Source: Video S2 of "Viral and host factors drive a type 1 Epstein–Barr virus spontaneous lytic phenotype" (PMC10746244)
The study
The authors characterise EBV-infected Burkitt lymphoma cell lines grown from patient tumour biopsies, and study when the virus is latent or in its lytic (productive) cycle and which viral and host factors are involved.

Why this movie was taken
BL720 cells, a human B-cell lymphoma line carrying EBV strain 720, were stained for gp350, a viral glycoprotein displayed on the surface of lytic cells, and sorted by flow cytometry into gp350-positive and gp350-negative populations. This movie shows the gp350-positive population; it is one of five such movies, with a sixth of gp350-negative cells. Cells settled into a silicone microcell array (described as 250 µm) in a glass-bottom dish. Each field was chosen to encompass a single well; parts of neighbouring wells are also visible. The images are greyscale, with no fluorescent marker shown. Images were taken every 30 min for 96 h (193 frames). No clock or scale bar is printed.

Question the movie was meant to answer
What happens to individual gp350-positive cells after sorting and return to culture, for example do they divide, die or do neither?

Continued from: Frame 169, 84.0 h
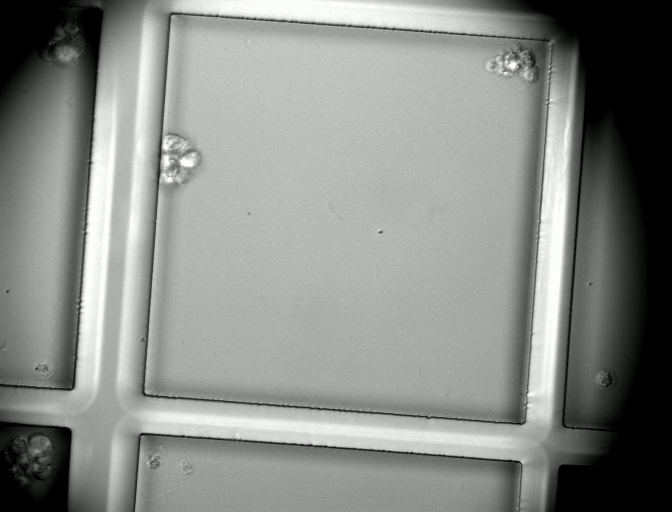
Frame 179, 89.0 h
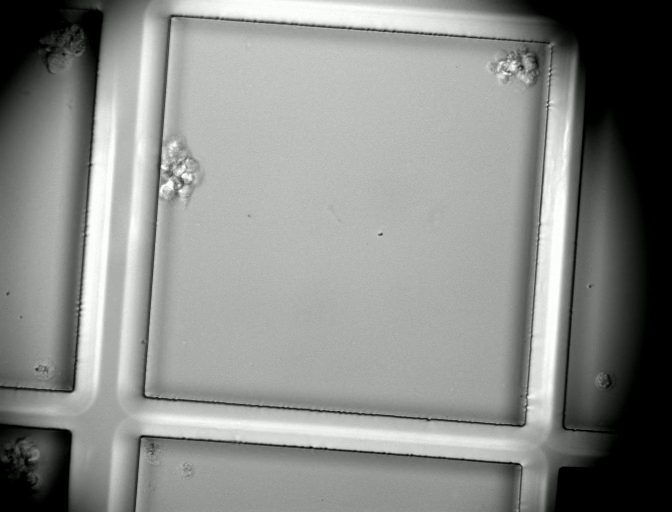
The left-wall colony of gp350-positive cells is still alive and remodelling. It spreads along the wall at 85.0–85.5 h, draws back into a rounded mass by 87.5 h, then radiates and lengthens to about 45 µm by 89.0 h, with a pointed projection at its lower end. Repeated protrusion and contraction of adherent cells probably drive this. Seven or so small lobes are now visible, but some could be blebs or remnants. One small, dark-rimmed round body stands out inside the colony at 88.5 h, possibly a member that has shrunk and begun to die. Proliferation stays probable, with no metaphase or separating pair seen.

The upper-corner cluster remains almost fixed, with one brief exception: a small round vesicle appears at its lower edge at 86.5 h and the bodies shift slightly by 87.5 h, after which the vesicle stays and the arrangement is again constant. A single slow change of this kind fits membrane swelling and settling in dead cells better than the continual reshaping of live ones, so the reading of death holds.

Clusters in the left and diagonal lower-left wells keep reshaping and shifting, so activity persists there too. The lower-well ghosts show no recovery; one moves a few micrometres to and fro, probably passively.

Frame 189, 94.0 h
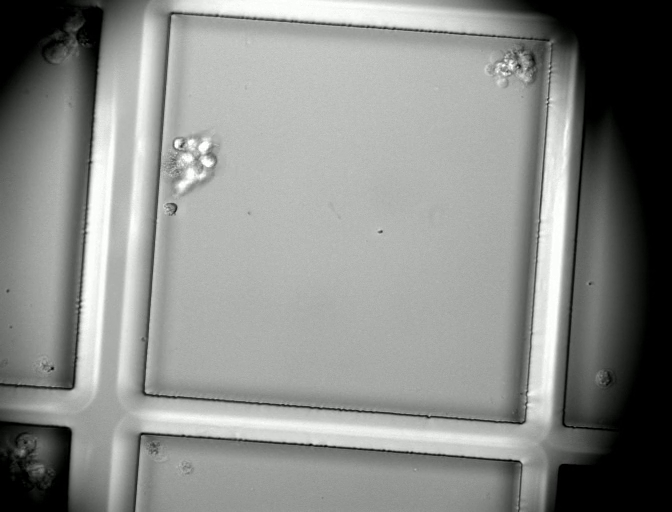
The left-wall colony of gp350-positive cells is still active but is also losing members. Small, round, dark-rimmed bodies appear inside it at 89.5–91.5 h and change place from view to view; at 91.5 h one lies at its lower edge by the wall. At 92.0 h a compact, granular body about 9 µm across sits roughly 20 µm below the colony, and it lies much closer at 93.0–94.0 h. Its look suggests a shrunken, dying cell pushed out by its moving neighbours, perhaps still tethered; a small crawling cell is less likely but not excluded.

The colony also shifts about 10–15 µm off the wall, with several rounded bright lobes and thin projections. Nearest the wall a pale, finely granular disc about 15 µm across is exposed at 92.5–94.0 h, resembling the ghosts of cells whose membranes have failed, so a second member is probably dead and living cells are pulling away from it.

The upper-corner cluster holds its position and arrangement, with small round vesicles at its edge. The diagonal lower-left cluster leaves view at 90.5 h and returns by 91.5 h, so crawling continues there. The lower-well ghosts show no recovery.

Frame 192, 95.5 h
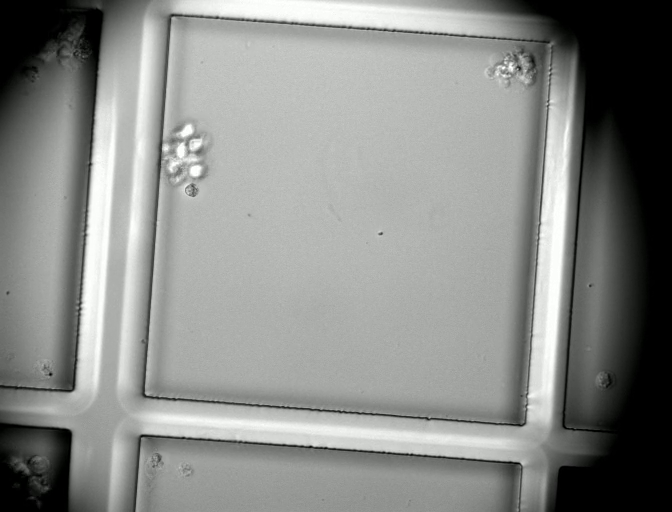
The left-wall colony of gp350-positive cells is still alive and remodelling near the end of the movie. It draws in its projections and returns to the wall as a compact rosette of about six or seven rounded bodies by 95.0 h, then lengthens along the wall by 95.5 h. Cells are probably contracting and protruding in turn while adhering to each other. Intact-looking bodies and granular remnants seem to be stacked at different heights, so proliferation there remains probable but uncounted.

The small separate body shifts about 12 µm away from the wall between 94.5 and 95.0 h while the colony moves toward it, then meets the colony's lower edge. It stays compact, round and granular throughout, which supports a dying cell or fragment swung on an unresolved tether rather than a crawler.

The upper-corner cluster does not change, as expected if its cells are dead, while clusters in the left and diagonal wells still reshape. The lower-well ghosts show no recovery. Over the movie, gp350-positive cells have therefore died, divided once clearly, or persisted as motile cells.

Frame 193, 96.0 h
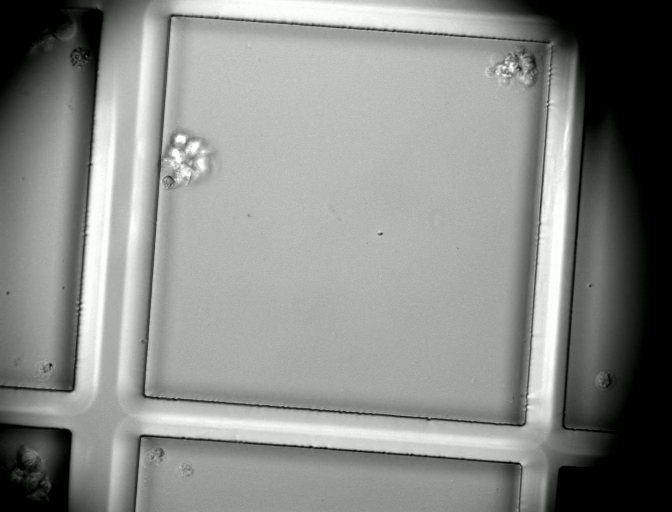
The left-wall colony of gp350-positive cells is still alive as the movie ends: within half an hour it shortens from a stretched group into a compact, radiating rosette, with its bright bodies more tightly packed. Actomyosin contraction and cell–cell adhesion probably drive this. The small granular body swings about 15 µm around the colony's lower edge to the wall, staying round and compact. This favours a dying cell or remnant carried by its neighbours over a crawler, though attachment is not resolved.

In the left neighbouring well, most of a cluster moves toward the edge of view and a dark granular body now stands apart near the wall, probably a remnant left behind by live crawlers. The diagonal cluster also reshapes, whereas the upper-corner cluster and lower-well ghosts barely change and are probably dead.

No further mitosis appears. The colony began as two cells, gained no visible arrivals and now covers roughly twice the area with six or more bodies, so growth by division is probable though no mitosis there was resolved. Individual gp350-positive cells thus had different fates, and gp350 display alone did not predict prompt death.

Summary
BL720 cells are EBV-carrying B cells. The lytic cycle normally makes late proteins such as gp350 after viral DNA amplification, and full replication is expected to kill the host. Here, gp350-positive cells took different courses. Several crawled within the first hour, one with a trailing knob resembling a uropod, so their cytoskeleton was working. Others died: one collapsed by 3.0 h and another probably broke up by 4.0 h. A third lay smooth and still for about ten hours, blebbed suddenly at 27.0 h and by about 32 h had a pale envelope around a granular core. Lower-well cells developed such envelopes by 4.5 and 29.5 h and became persistent ghosts. Lytic replication or sorting injury could be the cause.

One survivor showed a probable metaphase plate at 31.0 h and was two cells by 31.5 h. The daughters stayed joined, kept changing shape, migrated to the upper-corner remnants by 54.5–55 h and could be recognised until about 63.5 h. That cluster kept reshaping until about 79 h, then froze, so they probably died around 80 h. The left-wall group began at 8.0 h when a second cell joined a ragged one, showed three bodies by 24.0 h and five or six by 80.5 h, and was still active at 96 h, although one or two members appear to have died at 88–94 h.

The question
The movie answers partly: gp350-positive cells can die, divide, or persist for days. Death is supported by early collapse, by blebbing at 27.0 h and by swollen, then inert cells, though no viability dye confirms it. Division is clear once, at 31.0–31.5 h. Further division in the left-wall group is probable: its area roughly doubled and no cell was seen to join after 8.0 h, but no mitosis there was resolved, and dead members and spreading add to the area. Persistence is shown by that group and by neighbouring-well clusters still remodelling at 96 h, but not by the upper-corner cluster. Overlap, cells leaving view and few cells prevent reliable frequencies. In the companion movie of gp350-negative cells, cells also crawl, cluster and form a group of about eight rounded bodies by 70 h, and many then die with the same pale envelope. Neither division nor that form of death is therefore special to gp350-positive cells, and one field of each cannot show a difference in rate. Nor can this movie show whether the dividing cell was truly lytic.

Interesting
1. Both daughters of the dividing cell stayed active for at least 32 h. Late genes such as gp350 normally need viral DNA replication (PMC11195279), so an early-aborted cycle would not explain surface gp350; a cycle that failed after late-gene expression, gp350 from bound virions or a sorting error could. The division is near certain, its viral state unknown. Live reporters for immediate-early and late viral genes, with post-sort staining and viral DNA measurement in tracked daughters, would distinguish these.

2. Survivors stayed attached to each other and to debris, and the joined daughters migrated as a pair. Adhesion could favour survival or cell-to-cell viral transfer. The association is clear, its mechanism and benefit guesses. Blocking adhesion molecules such as LFA-1/ICAM-1, or seeding single cells with and without debris, would test it.

3. Blebbing and pale swelling around a condensed core can be stages of one death: the upper-corner cell blebbed at 27.0 h, swelled over the next hours and lost its envelope at 48.5 h. This fits apoptosis followed by secondary membrane failure, whereas the lower-well cell went from smooth to swollen within two views with no blebbing seen. I am moderately sure of the shapes, unsure of the pathways, and the swollen form alone should not be read as lytic. Annexin V, a membrane-impermeant dye, a caspase reporter and a viral-replication inhibitor would help.

